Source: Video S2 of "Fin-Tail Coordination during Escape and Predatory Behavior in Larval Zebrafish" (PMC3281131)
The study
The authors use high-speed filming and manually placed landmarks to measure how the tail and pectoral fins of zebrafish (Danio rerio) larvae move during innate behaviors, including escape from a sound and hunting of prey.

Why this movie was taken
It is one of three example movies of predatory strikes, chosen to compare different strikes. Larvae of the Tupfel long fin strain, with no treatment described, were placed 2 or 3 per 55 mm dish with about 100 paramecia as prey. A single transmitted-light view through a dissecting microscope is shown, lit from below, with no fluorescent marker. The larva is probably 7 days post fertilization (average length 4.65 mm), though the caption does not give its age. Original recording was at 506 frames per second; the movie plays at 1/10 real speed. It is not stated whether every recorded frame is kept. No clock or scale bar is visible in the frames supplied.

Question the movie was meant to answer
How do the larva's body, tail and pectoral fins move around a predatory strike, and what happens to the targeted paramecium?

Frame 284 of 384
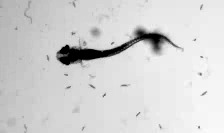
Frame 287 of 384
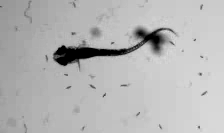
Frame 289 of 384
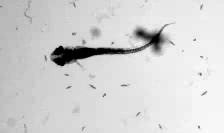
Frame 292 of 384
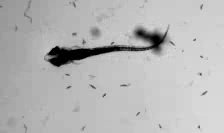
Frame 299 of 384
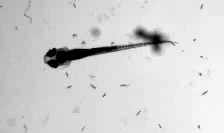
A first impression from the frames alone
Fins change from alternating, to folded, to synchronous within about 20 ms. The fins alternate with the tail until frame 287. The far-side fin then omits its expected outward swing as the tail hooks to its side, and both lie back at frame 292. They swing out and forward with only a few milliseconds' offset by frame 299, then make paired strokes with the tail nearly straight (307, 318, 329). Skipping a beat at the moment of gape, while trunk bending still continues, suggests that the fin rhythm can be suppressed and reset separately from the axial rhythm.

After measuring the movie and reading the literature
Larval fins switch from out-of-step to paired strokes
As this young zebrafish grabs its prey, its two front fins stop beating out of step, lie back for a few thousandths of a second and then sweep forward together, a sequence the source paper already plots for this same strike; in this one strike no fin beat is missing, although one comes late.

A zebrafish larva closing on a paramecium must accelerate, open its mouth and stop. The first reader saw the pectoral fins alternate, fold and then beat together within about 20 ms, and proposed that the fin rhythm skips a beat at gape while the trunk still bends.

Two tests that would settle the cause cannot be run here: missed strikes, and swims of matched speed without gape (other bouts reach 0.7 against 1.25 px/frame). Nothing records muscle or nerve.

The sequence is real in this one strike. The upper (right) fin peaks at about 271-272 and 282-283, the lower (left) at 274 and 286; both lie back at 291-292; both are forward at 297-299 and again at 314-316, with the tail nearly straight. The earlier offset is only 5-7 ms of a roughly 24 ms cycle.

No beat is missing, in 0 of 2 fins. The lower fin's interval is 12 frames before and 12.5 across capture; the upper's goes from 11 to 14.5, late rather than absent. The tail tip hooks to the upper side, so by the paper's rule the lower fin should be out, and it was. Mouth opening starts at 290-291, about 8 ms after the upper fin has lain back, and both fins re-extend with the mouth open. Against my reading, the tail tip is still far to one side at 291-292 and straightens only by 295-296. In another strike, Fig. 4A, the left fin's interval across capture is about 1.7 times its previous one, so a pause or missed beat may occur there.

Folding falls in the fastest part of the lunge, and fins stay flat in the fast swim of an escape without gape (Fig. 2A). Drag alone is unlikely: the lower fin swings out near peak speed. Paired strokes are not confined to capture (Fig. 5B).

In the other movies, fins lie back near mouth opening and extend again in 2 of 2; pairing is clear in one, alternation precedes in neither. All four plotted strikes (Figs. 4A, 6A-C) show both fins near zero around capture, then joint extension.

The paper therefore already has it: Video S2 is Fig. 6B, whose timings match mine, and the text links joint extension to braking. The review PMC4097112 covers alternation and active adduction.

My conclusion, about 75%: a known switch from approach beats to laid-back fins to braking. Timing is seen; neural control and braking force are untested. Only finer frame timing is added.

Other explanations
1) Fin rhythm suppressed and reset separately from the axial rhythm (first reader), about 12%. For: one of two fins has a late beat here; tail still bent while fins lie back; Fig. 4A's longer gap. Against: the lower fin's interval is unchanged across capture (12 then 12.5 frames), folding starts before gape, and the tail wave ends within about 4 frames.

2) Passive drag as sole cause of folding, about 6%. For: folding occurs in the fast phase. Against: the lower fin abducts as speed rises, and both start forward at 293-294 with head speed still 0.8-0.9 px/frame. A partial contribution is not excluded.

3) One continuing fin rhythm that simply slows and drifts into step, about 7%. For: intervals lengthen steadily (lower 12, 12.5, 15.5; upper 11, 14.5, 19). Against: stroke amplitude rises (about 105° to 140° here; 87-95° to 140-165° in Fig. 6B).

4) Tracking or compression artefact: rejected, since fins are visible frame by frame and the paper's hand-placed landmarks agree.

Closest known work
PMC3281131 (source, opened) is nearest: same larva, same strike, same fin traces. What is left as new is only finer frame timing: folding precedes gape by about 8 ms in one fin, and one late beat.
PMC4097112 (opened): review of larval pectoral fins. Same modes: joint abduction at bout start, then alternation at about 30 Hz, beats without the axis, active adduction in fast swimming. Differs: no strike analysed in the passages read.
PMC3675323 (opened for 'pectoral' and 'brak'): zebrafish strikes across ages; pectoral movements marked in one juvenile dark-feeding episode, no fin phase in the passages returned.
PMC12237402 (opened for the same words): no match.
PMC6783269 (abstract only): fin-body coordination in climbing.

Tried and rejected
Tail tracing gave missing values, crashed, then worked for the trunk only. Tail-tip segmentation failed in several frames, e.g. 284, 287, 289 and 290; only 288 and 291-297 were used, checked against the images. A ridge tracker locked onto the dark head and was discarded with its correlations. A background-normalised crop of S3 missed the head and was replaced. Synchrony as a strike-only mode was rejected: this larva makes paired double strokes without gape at about 144-163. 'No beat is ever skipped' was narrowed to this strike after reading Fig. 4A closely.

